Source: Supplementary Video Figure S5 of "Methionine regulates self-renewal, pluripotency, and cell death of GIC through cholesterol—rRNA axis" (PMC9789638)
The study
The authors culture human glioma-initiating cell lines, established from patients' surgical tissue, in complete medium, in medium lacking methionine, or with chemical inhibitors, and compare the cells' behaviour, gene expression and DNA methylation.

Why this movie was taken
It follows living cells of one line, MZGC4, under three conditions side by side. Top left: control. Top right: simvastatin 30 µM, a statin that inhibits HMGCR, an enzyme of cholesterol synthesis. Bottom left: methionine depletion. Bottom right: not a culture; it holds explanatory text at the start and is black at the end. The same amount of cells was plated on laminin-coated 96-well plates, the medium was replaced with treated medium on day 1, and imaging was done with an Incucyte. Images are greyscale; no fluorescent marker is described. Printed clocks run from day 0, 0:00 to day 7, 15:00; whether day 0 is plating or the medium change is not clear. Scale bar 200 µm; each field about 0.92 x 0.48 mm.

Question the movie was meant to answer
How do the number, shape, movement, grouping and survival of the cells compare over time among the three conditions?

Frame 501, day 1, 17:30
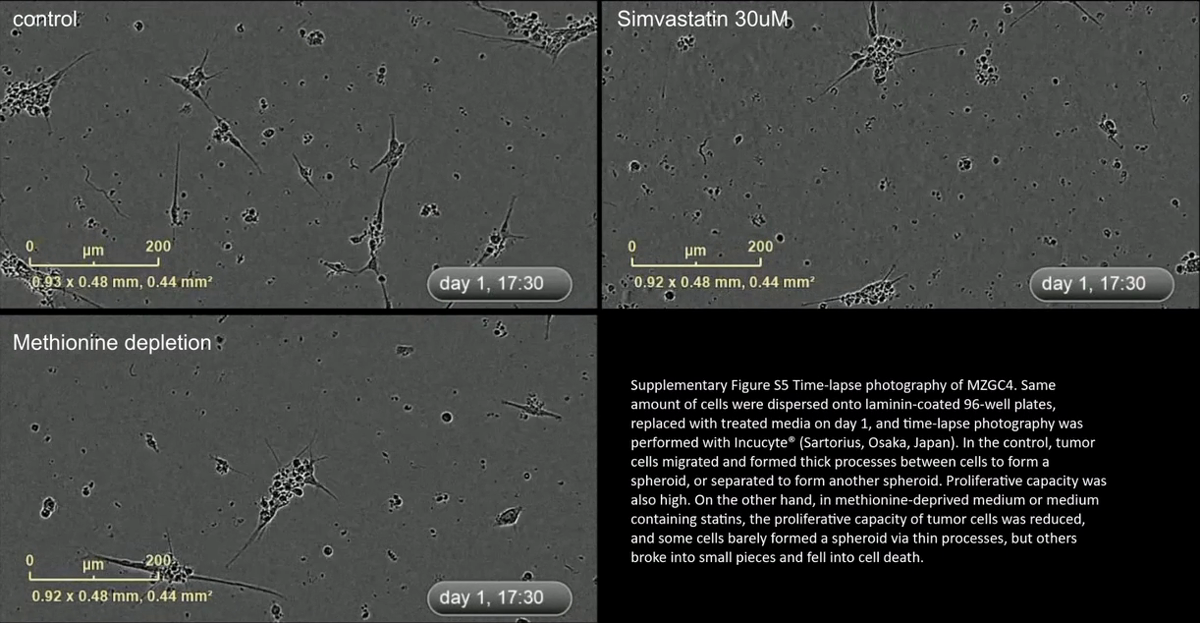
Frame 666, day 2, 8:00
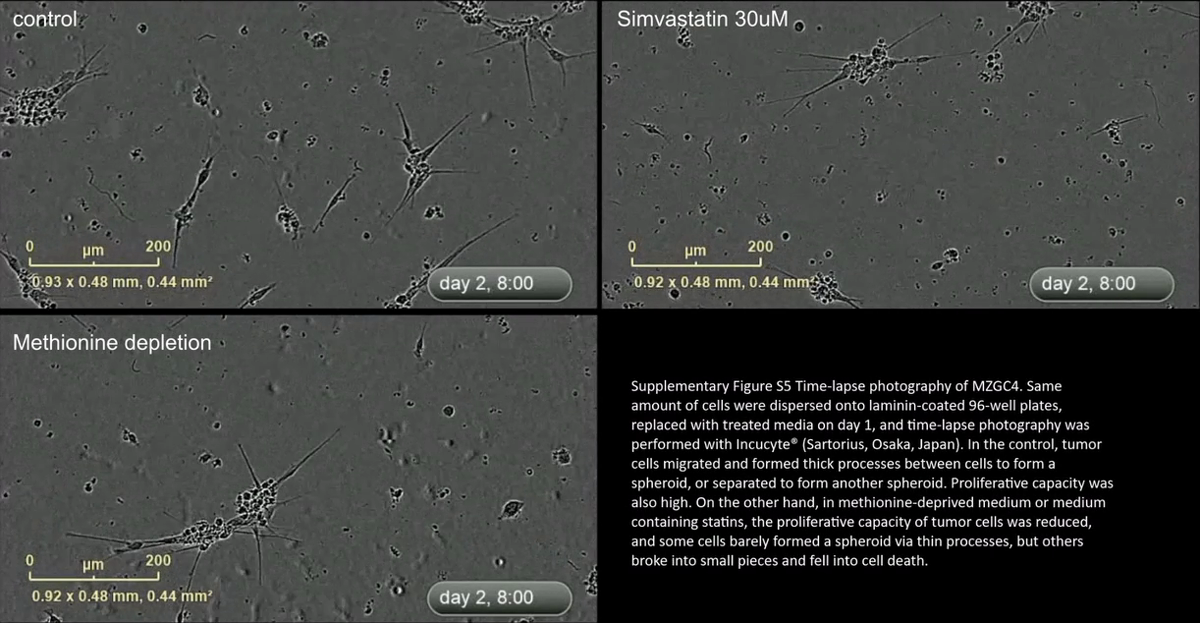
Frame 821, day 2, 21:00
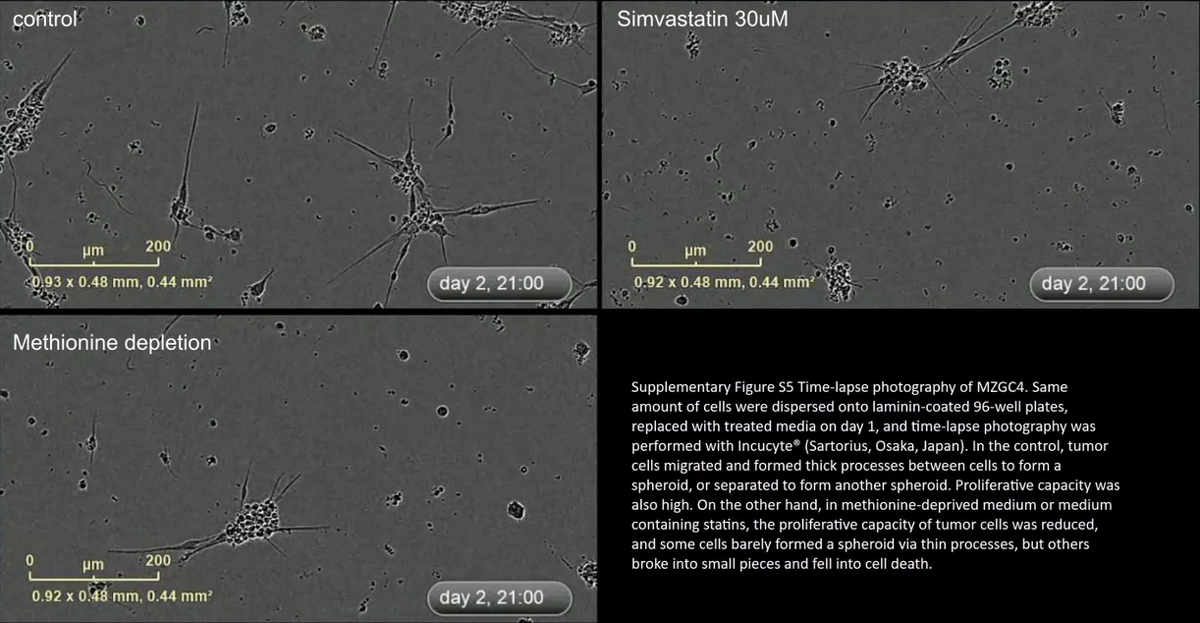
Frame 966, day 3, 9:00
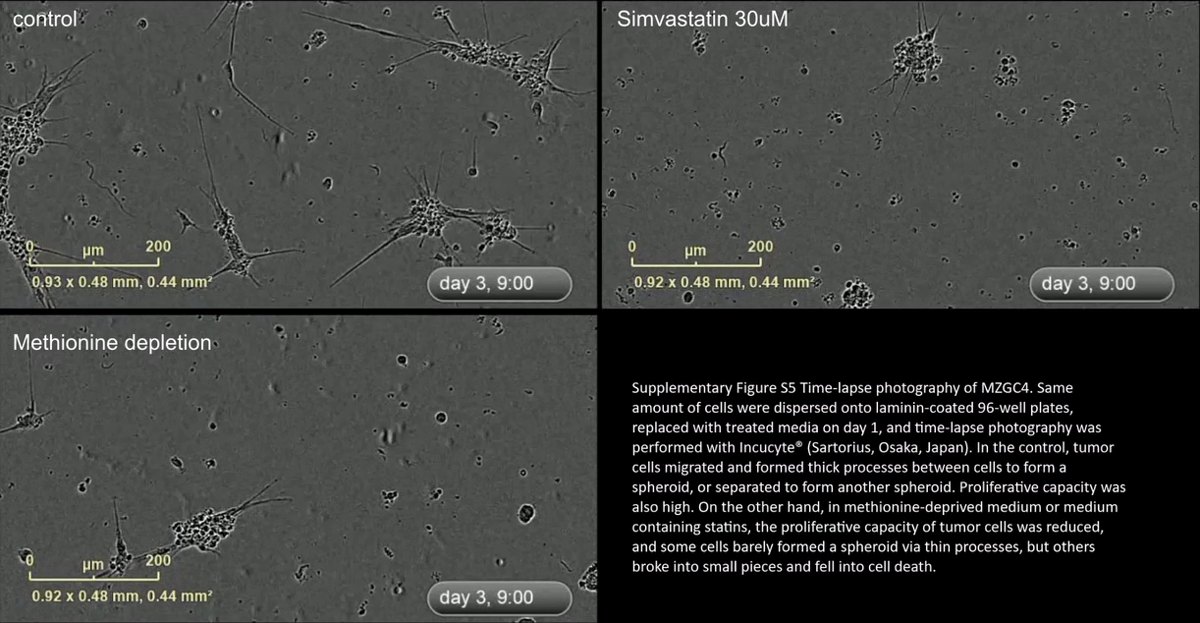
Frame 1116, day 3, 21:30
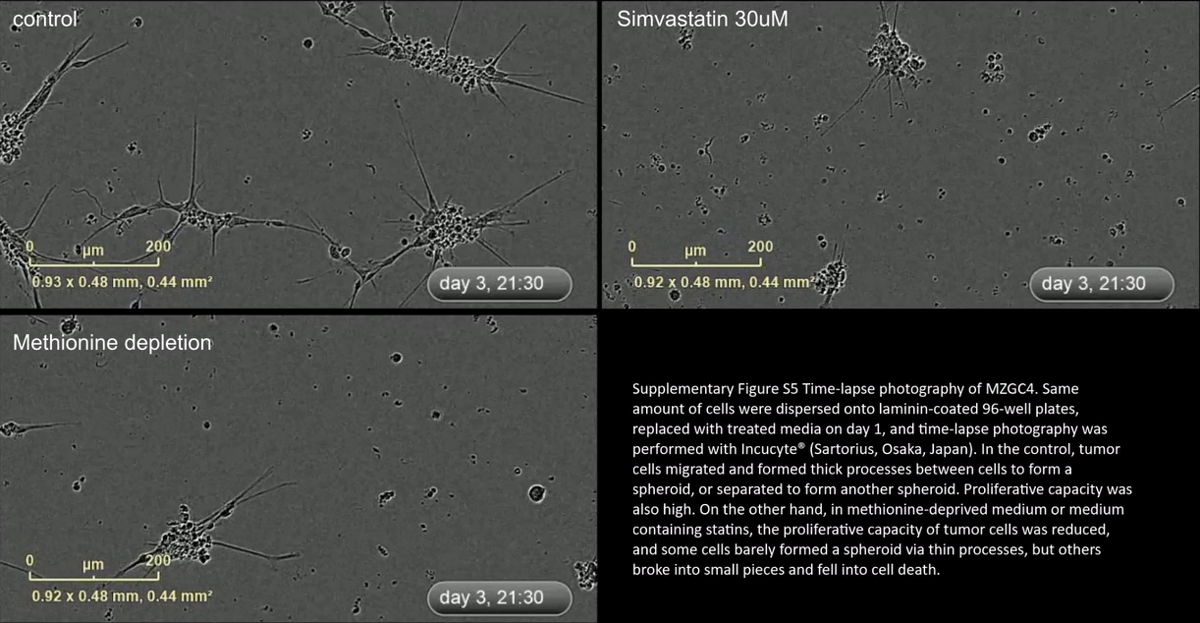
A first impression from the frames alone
A long-rounded body seems to become a spindle cell after more than two days and then rounds again. Seen: a halo-edged round body sits in much the same area from about day 1-2 to day 4, 9:00. A spindle stands there from about day 4, 13:00 to day 5, 4:00, and a round body is there again by about day 5, 8:00, with no visible division. Established: methionine-dependent tumour cells can arrest in late S/G2 when methionine is removed. Inference: if this is one cell, it may be a reversibly arrested or dormant-like survivor, or a cell that left a prolonged mitotic-like rounding without dividing. Round-body counts would then overestimate death. Identity across the sampled frames is not proven, since a spindle could have crawled in and replaced the body.

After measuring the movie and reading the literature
Starved tumour cell rounds and re-stretches for days
In medium lacking methionine, one followed brain-tumour cell that looked round and inert for about a day and a half was still moving: it stretched out for about 15 hours, rounded again, and about a day later broke into lobes.

First, the limits. This is one cell in one well. A matched control track, a DNA label, a viability dye and methionine add-back are all absent, so neither the cause nor the cell-cycle state can be tested. No clear division was found to validate the statement that it did not divide.

The question was whether an isolated round body in the methionine-depleted well became a spindle and rounded again. It did. I aligned the well on fixed debris and followed the body about every 30 minutes from 31.5 to 154 h, with one bad image and no gap above one hour. Half-hourly strips show the conversions and no incoming spindle. A few jumps reached 18-31 um.

The first reader's timeline needs correcting. The cell was a flattened lens or spindle until about 59 h, not a round body. It then rounded, stretched briefly at 71-72.5 h, stayed round for about 34 h, was a spindle for about 15 h (107.5-123 h), and rounded again. Of four later round phases, two ended in a spindle, one in thin processes, one in lobing.

While round for 34 h the body wandered with a radius of gyration of 21 um, against 0.2 um for debris. Its diameter was 21-22 um in all four phases. Counting it as dead by shape would have been wrong, because it re-spread. Motion alone proves less, since the later lobed body moved even faster.

From 146.5 h it grooved, blebbed, left a pale disc, was briefly bipolar, then became a lobed body collecting debris. I favour fragmentation; late cytokinesis is not excluded.

The simplest meaning is reversible interphase rounding from weak adhesion or contractility; this mechanism is inferred. Switching is not specific to starvation: at the same spot on day 0, three round phases of about an hour each gave way to spindles, and the cell later stayed spread for 27 h before its long rounding. Two cells overlap at 13-30 h, so lineage before 31 h is uncertain. Mitotic arrest is unlikely. S/G2 arrest is untested; a larger later diameter would fit it, but the paper's cytometry shows S and G2/M falling in another line.

The source text, Figs 1 and 5 and supplementary methods do not describe this. The nearest paper opened shows glioma cells rounding, stretching and moving after SOX2 loss; arginine-starved glioblastoma cells change shape reversibly. What remains new is one multi-day example under methionine depletion, useful mainly as a warning against shape-based death counts.

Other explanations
1. A different spindle replaced the round body (about 3%). For: sampled stills allowed it; a few jumps up to 31 um. Against: half-hourly strips show the conversions, gaps 1 h or less, usually one object in range.
2. Prolonged mitotic arrest with slippage (about 8%). For: long rounding, flattening without division, later cleft; no nuclear marker. Against: large displacement, two re-elongations, re-rounding to the same size, similar rounding on day 0.
3. Dormant-like or S/G2-arrested survivor (about 20%; a cycle state, compatible with the best explanation). For: no division seen for about 115 h, constant size, about 1.8-fold larger volume than on day 0 if the same lineage. Against: the paper's cytometry shows S and G2/M falling on depletion in MZGC1; cell later fragmented; no rescue. The size step could also be a different or merged cell.
4. Dead throughout the round phases (<3%). Against: it re-spread.
5. After 146.5 h: fragmentation or death about 70%, late cytokinesis about 25%. For cytokinesis: perfectly round for about 1 h, then a cleft and blebbing. Against: lobes stay joined, a bipolar single shape returns, and similar grooves at 111 and 137.5 h did not separate.
6. Drift or focus artefact: excluded (debris radius 0.2 um; one bad image removed).

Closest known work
Nearest: PMC3228695 (opened). SOX2 knockdown in U343/U373 glioma cells; live imaging shows cells bleb, fully round, stretch and move worm-like; FAK activity down. Same: glioma round-and-stretch with movement. Differs: knockdown, no methionine depletion, no multi-day track. What is left as new: only one example under methionine depletion, over days.
PMC4282698 (opened): arginine starvation alters glioblastoma cell shape without apoptosis, reversible from 3 h after refeeding. Differs: arginine; reversal by refeeding.
PMC5341870 (opened): methionine deprivation lowers FAK phosphorylation and migration in breast cancer cells; against the motile reading, migration falls there.
PMC8773151 (opened): drug-induced mesenchymal-amoeboid transition in glioma.
PMC10165398 (opened): interphase rounding after partial adhesion loss resembles mitotic rounding; cells can respread.
PMC4226717 (opened): methioninase traps HeLa and MCF-7 in S/G2.

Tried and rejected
Phase-correlation registration failed or jittered; replaced by debris matching, residual about 0.2 um. First tracker lost the cell at gaps; redone. First debris templates were misplaced; corrected. Tracking after about 172 h jumped to static debris and was discarded. An automatic search for divisions in all three panels returned 1 candidate, which was static debris: with no visible positive control, 'no division' rests on the continuous track and constant size. Counts of large compact bodies per frame were higher late in the depleted well (day 3, 1.06 against 0.00 control) but this one cell makes up much of that, and clumps and debris are mixed in, so no treatment effect is claimed. Not run: tracking of isolated cells in the control and simvastatin panels.

